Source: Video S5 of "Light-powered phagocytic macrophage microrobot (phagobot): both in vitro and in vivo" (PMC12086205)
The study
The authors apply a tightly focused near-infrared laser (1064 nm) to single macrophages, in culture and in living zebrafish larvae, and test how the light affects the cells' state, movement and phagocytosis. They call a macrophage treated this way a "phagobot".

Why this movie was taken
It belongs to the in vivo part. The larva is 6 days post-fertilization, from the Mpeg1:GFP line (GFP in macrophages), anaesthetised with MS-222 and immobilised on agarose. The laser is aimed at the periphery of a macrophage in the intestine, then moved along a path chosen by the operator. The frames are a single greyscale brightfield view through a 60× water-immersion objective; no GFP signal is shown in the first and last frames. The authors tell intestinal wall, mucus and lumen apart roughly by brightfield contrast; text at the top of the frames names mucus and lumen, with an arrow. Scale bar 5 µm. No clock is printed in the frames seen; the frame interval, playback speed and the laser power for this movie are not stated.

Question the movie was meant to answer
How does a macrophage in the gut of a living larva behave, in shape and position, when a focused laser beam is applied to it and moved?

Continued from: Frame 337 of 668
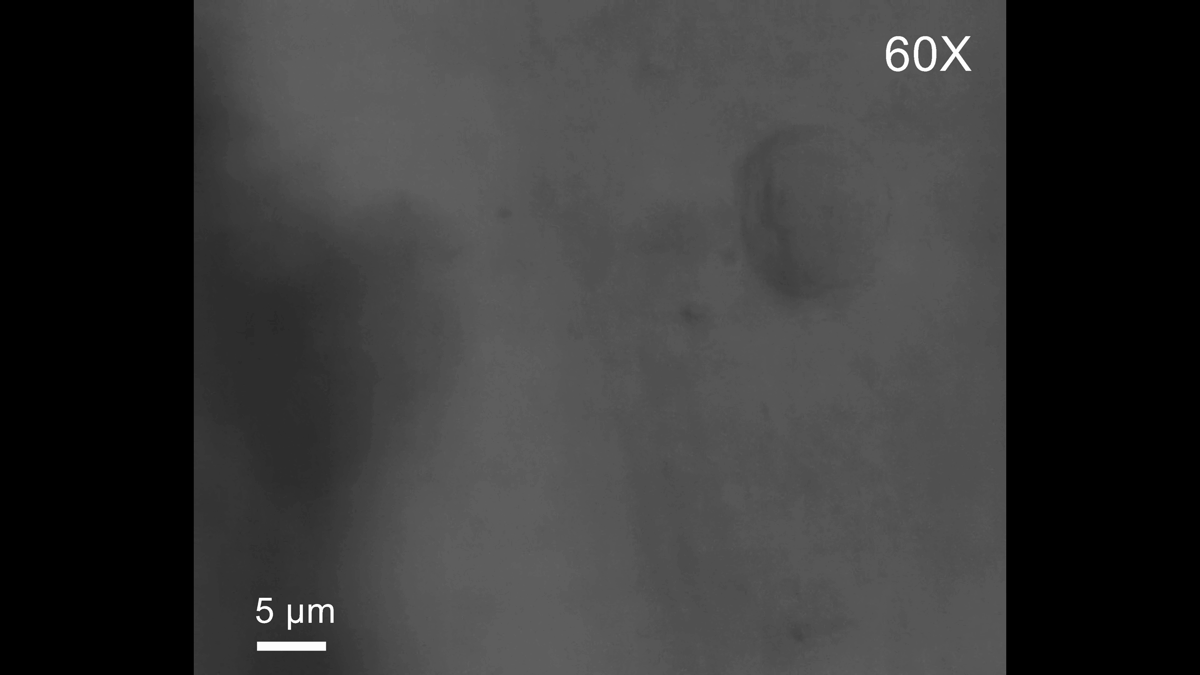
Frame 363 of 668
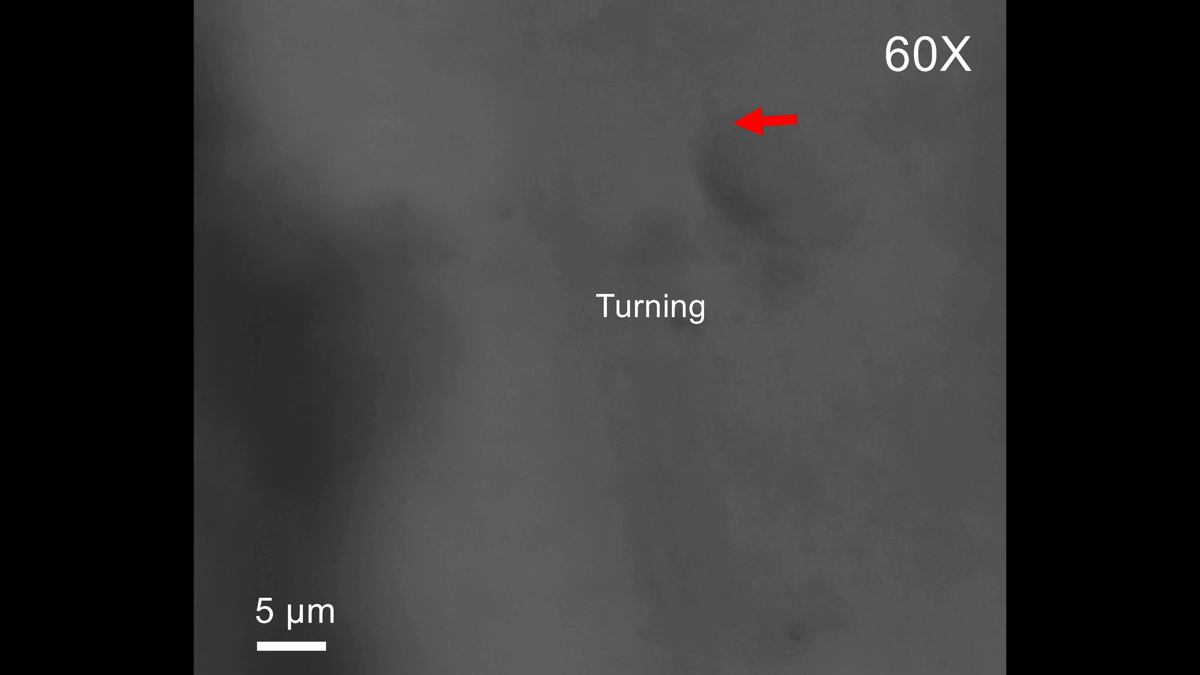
The macrophage begins another turn, and its outline swings as well as shifts. For most of the interval it barely moves, creeping about 1 µm. The laser mark is then drawn just inside its leading margin, far from the cell's centre, with the arrow pointing toward the wall. Soon afterwards the margin jumps about 2 µm that way, and the cell also shifts sideways toward the marked end. The wall, a small particle and a nearby clump hardly move, so bulk flow is unlikely.

The slightly oblong cell's long axis tilts from roughly parallel to the wall to oblique, and the dark crescent along its wall-facing margin tilts in the same sense. An off-centre pull on a weakly anchored cell would exert this torque. A cell drawing in its rear as it repolarises toward the light would look similar, though no pseudopod is visible. Internal detail blurs at the jump, so a focal change may also exaggerate the tilt.

A dark patch is left where the cell's rear was. It lies where the nearest clump disappeared under the cell earlier, so it is probably that clump uncovered rather than a tail.

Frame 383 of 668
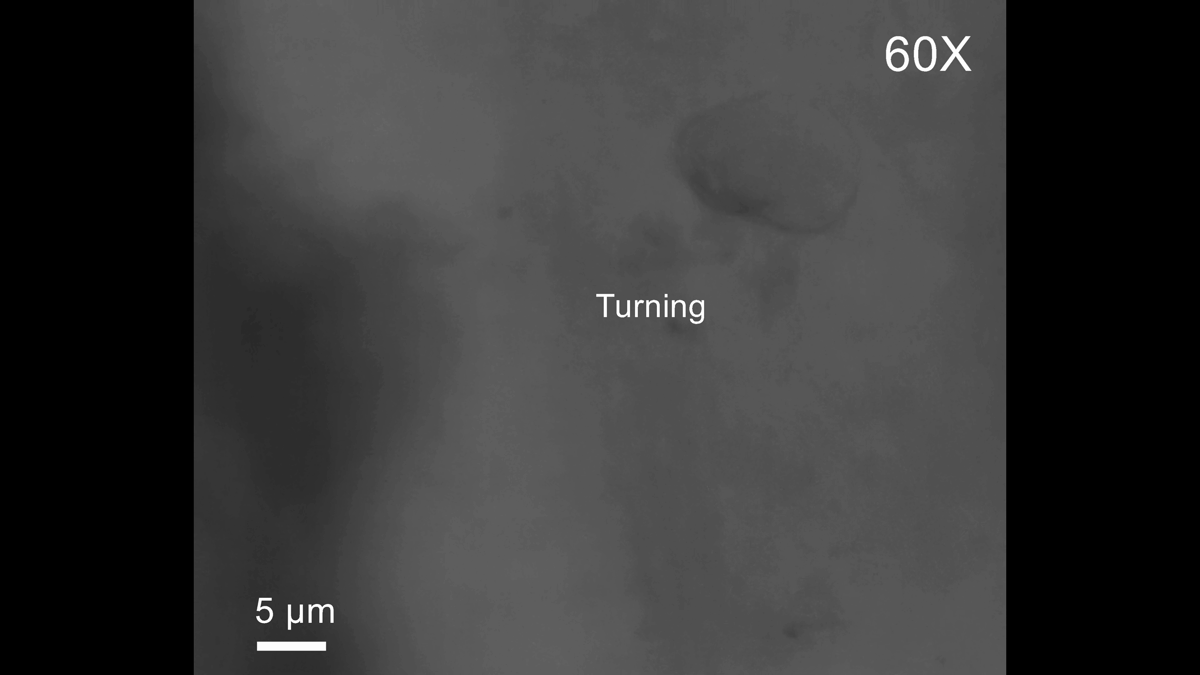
The macrophage finishes its turn and then holds, its long axis now pointing roughly toward the wall. Its leading margin advances only about 1 µm, nearly all at the start, and its rear underside then swings up by about half a micron. When the laser mark is drawn again, it sits on the leading tip, about 8 µm from its previous place. A trap holding an aligned, weakly anchored cell would look like this, but the mark is a fixed annotation, so its stillness does not show that the beam is holding the cell.

The outline is clearly oblong, about 14 by 9 µm, with a shallow dent on its lower side, against 10 by 11 µm at first. Pulling at one end may have stretched the cortex, but a flattened cell turned onto its side would look similar, and the sharpening focus exposes more of the margin. Active elongation remains possible, though no pseudopod is visible.

The dark patch beneath the cell stays in place as the margin draws away, as expected of a debris clump rather than a tail.

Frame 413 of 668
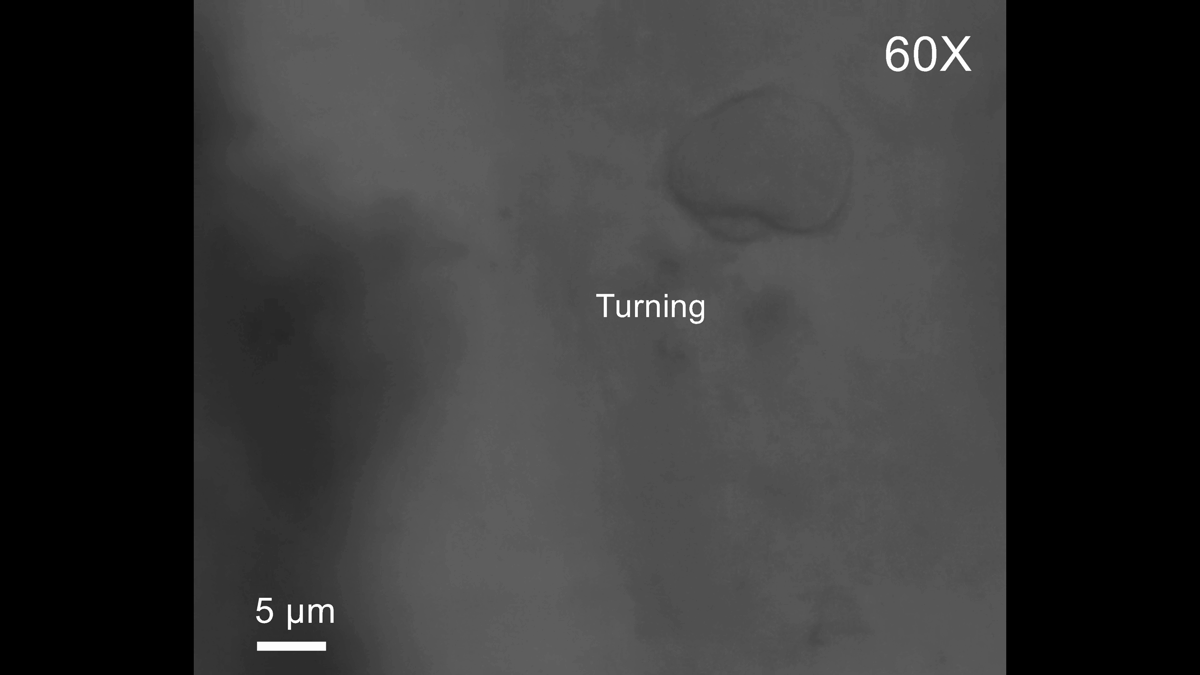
The macrophage holds its place, and the interest shifts to its underside, where a pale, smooth lobe about 4 µm wide and 1 µm deep now lies outside the dark margin, beside the dent. It could be a bleb, where membrane lifts off the actin cortex under internal pressure. In other cells, cortical stress or heating can trigger this, and the persistent dark line would then be the cortex at its base.

However, the lobe shows up abruptly about a third of the way in, as the cell's internal detail fades and nearby debris changes sharpness, then barely changes. A fold of the cell, or mucus lodged in the dent, brought into focus is at least as likely. No cup or uptake is visible.

The cell also looks fuller, about 13 by 10.5 µm, which weakens my suggestion that pulling had stretched it and favours a changed optical section or slight tilting. It moves about half a micron at most, and with no laser marker visible, neither holding by the trap nor release can be read.

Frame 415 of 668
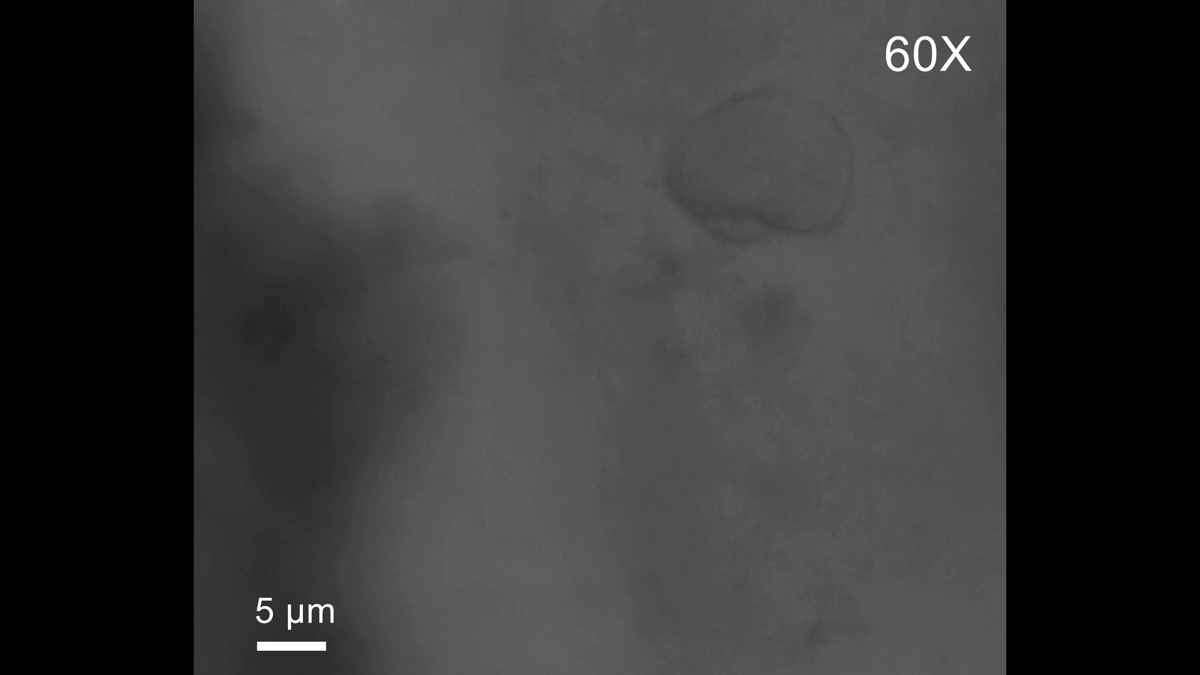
The macrophage does not visibly move or change shape over these two frames. It keeps its place relative to the wall and the dark patch beneath it, and its outline stays within about 0.2 µm. The "Turning" label has gone, which probably marks the end of the authors' turning manoeuvre, but the cell itself shows no matching release, recoil or rounding up.

The pale lobe on its underside persists beside the dent at essentially the same size, with the dark line still at its base. In other cells, blebs swell over seconds and retract over tens of seconds or more, so so short a view cannot separate a stable bleb from a fold or trapped mucus. The margin and nearby debris change only slightly in contrast, as a small focal drift would produce. With no laser marker visible, a cell held by the trap and one simply resting in mucus would look alike.

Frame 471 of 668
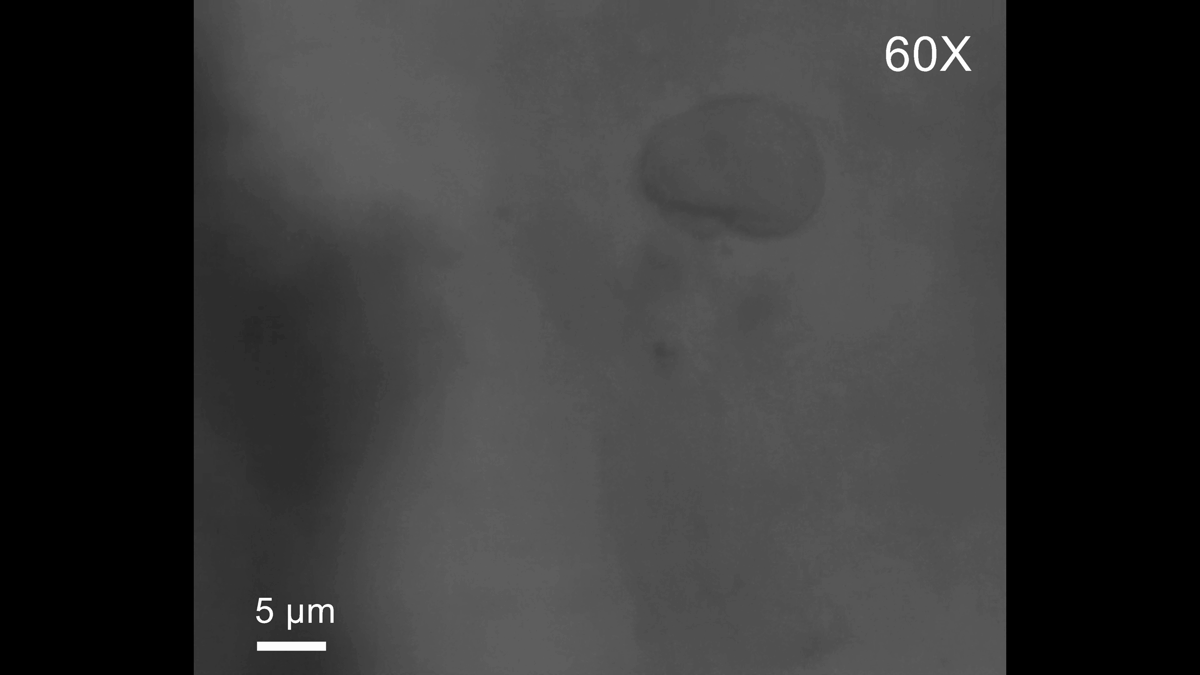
The macrophage sets off again, moving about 2 µm toward the wall. It stays still for roughly the first third, then creeps fairly evenly. A speck near the wall hardly moves and another below the cell shifts only about 0.5 µm, so uniform flow is unlikely. The blurred dark patch, however, drifts about 1 µm the same way, partly before the cell starts, so dragged or recoiling mucus may contribute. A renewed pull fits, but no laser marker is visible to show it.

The pale lobe travels with the cell, which makes it more likely to be part of the cell, or stuck to it, than loose mucus. It then shrinks and fades while the dark line at its base thickens. Bleb retraction, in which actin and myosin rebuild the cortex and draw the membrane back, would look like this. Slight rolling or the concurrent focal change could equally hide it.

The dent persists, leaving a bean-shaped outline of about 13 by 10 µm, without a pseudopod or tail.

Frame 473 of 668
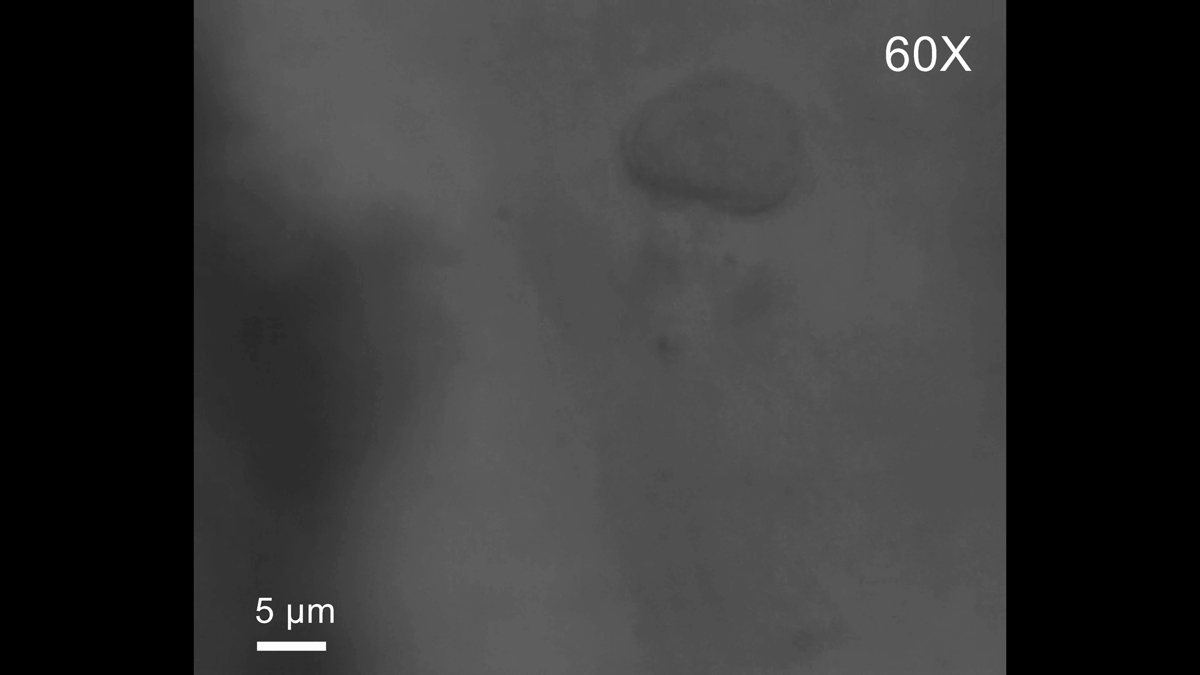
The macrophage is found about 2 µm farther along its oblique path toward the wall, still rounded and without a leading pseudopod. A quick trap step, or mucus yielding after resisting, could produce such a hop. But the debris beneath the cell shifts and changes sharpness in the same instant, as it would if recording time were missing here. The abruptness is therefore not good evidence for pulling; ordinary slow movement across a gap would look the same.

Uniform flow cannot explain the change. The wall stays put and other debris shifts only about 0.5 to 1 µm. The speck just beneath the cell shifts about 0.7 µm away from it, opening a gap of roughly 3 µm. It is therefore probably loose debris, not a trailing tail; recoiling mucus or local backflow might have displaced it.

The pale lobe is now barely discernible, the dent is shallower and the underside's dark band is broader, while the opposite margin softens. With debris sharpening at the same time, tilting or refocusing is at least as likely as bleb retraction.

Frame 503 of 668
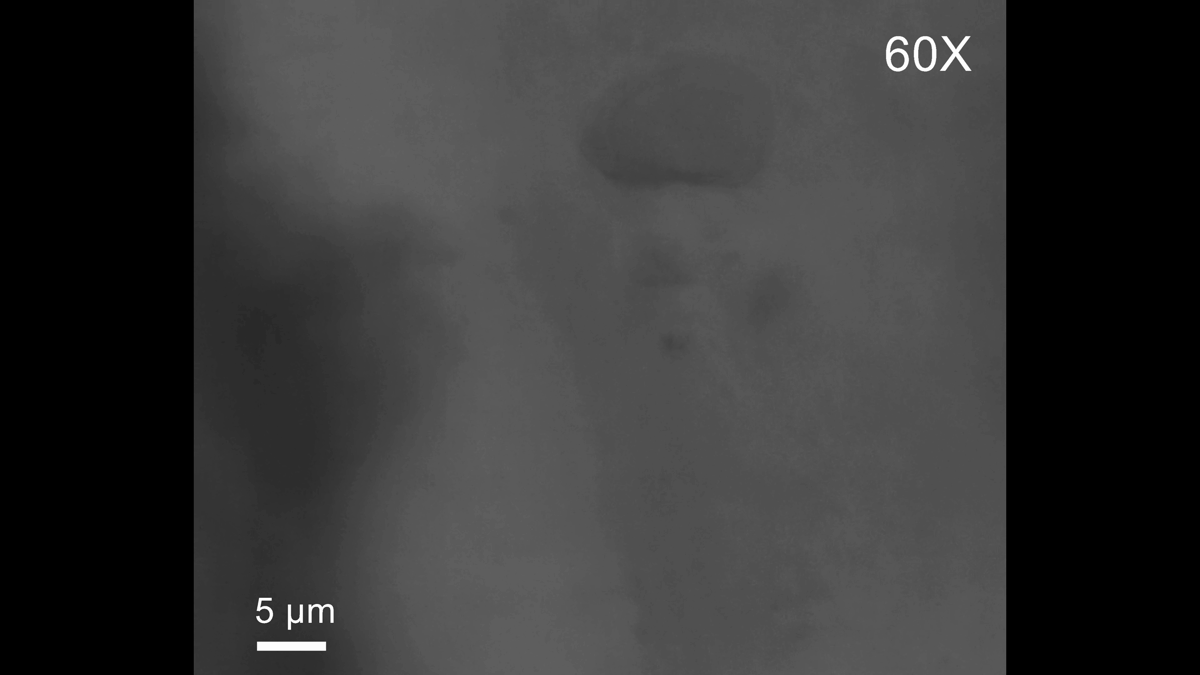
The macrophage continues obliquely toward the wall, creeping about 1.5 µm with its shape almost unchanged and then appearing about 2 µm farther on at the very end. No pseudopod precedes either movement. Pulling through material that resists and then yields would give such a pattern, but this last shift again comes with a change of focus and of the debris, so missing recording time is at least as likely as a true jump.

Debris beneath the cell hardly moves during the creep, then shifts about 0.5 µm or more in roughly the opposite direction at the end, while the wall stays still. That argues against the cell being carried by uniform flow; local backflow or recoiling mucus could contribute. The creep itself, on a time-lapse scale, is compatible with either gentle pulling or the cell's own movement.

At the end the dented underside looks nearly straight, the wall-facing end tapers, and the cell measures about 13.5 by 9 µm. Its margin is blurred and the whole scene is changing, so this shape is not reliable evidence that drag or pulling has deformed the cell. The fading of the lobe and dent together is likewise no support for bleb retraction.

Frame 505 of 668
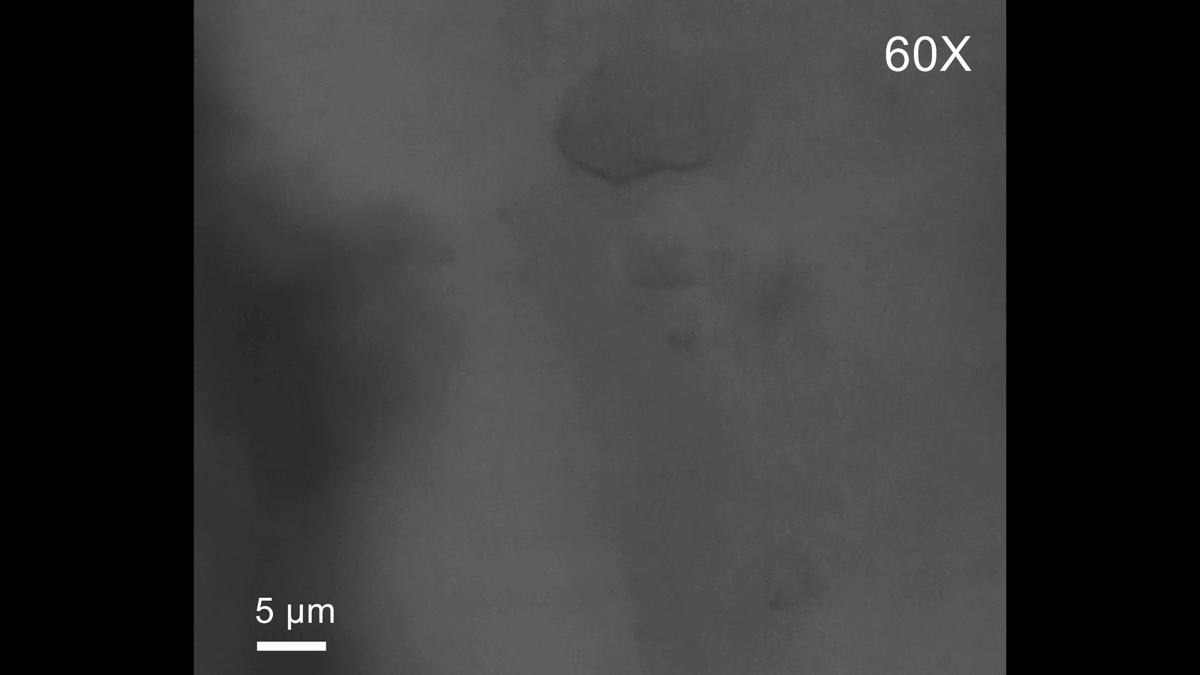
The macrophage's wall-facing margin is about 1.8 µm farther on, again without a pseudopod beforehand. This completes the same abrupt change as in the preceding frame, in which focus and debris also alter. A gap in the recording is therefore the simplest reading; slip through yielding mucus or a quick trap step remain possible, and the change does not separate pulling from crawling.

The wall barely moves, while debris beneath the cell shifts about 0.5 to 0.8 µm roughly the opposite way. Uniform flow cannot carry both; local backflow or recoiling mucus may contribute, though refocusing could exaggerate the offset.

The dent is clear as a thin, scalloped line along the underside, and the wall-facing end is rounded rather than tapered, so the cell has not lost its bean shape. The pale lobe does not clearly return. The rear margin fades as debris elsewhere sharpens, so shortening or rear contraction cannot be inferred.

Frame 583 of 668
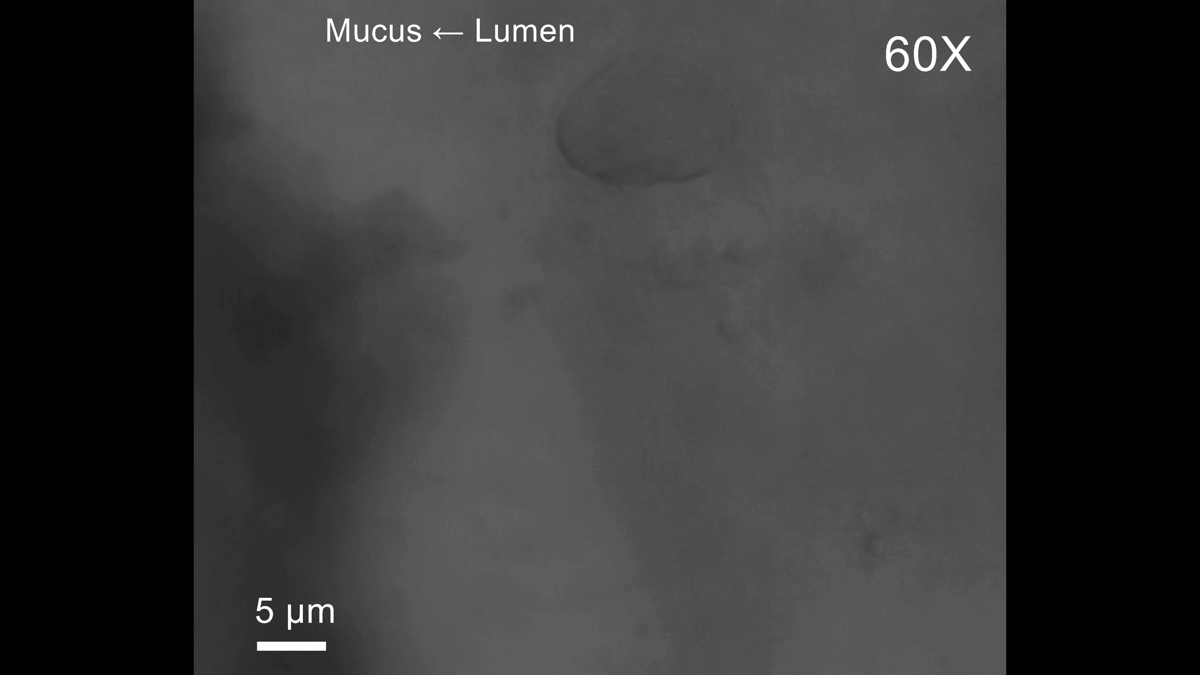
The macrophage makes almost no net progress while loose debris beneath it is swept away from the wall, so something is probably holding it against a local flow. It edges about 0.5 µm toward the wall, slips back roughly 1 µm midway, then recovers about half of that. During the slip, nearby debris also shifts away from the wall by about 1.5 µm; over the whole interval it travels about 3 µm, and a more distant particle about 7 µm. A speck by the wall stays still.

A shared push followed by the cell's partial recovery suggests a trap, elastic tethering to mucus, or a cell with some grip of its own. Debris at other depths might simply move faster, and no laser marker is visible.

The underside dent becomes shallow, leaving a smoother oval of about 12.5 by 9 µm. Relaxing cortical tension or slight rolling could do this, though the far margin also sharpens, as in refocusing. The lumen-to-mucus label names a return toward the wall, but no clear entry into mucus, pseudopod or uptake is visible.

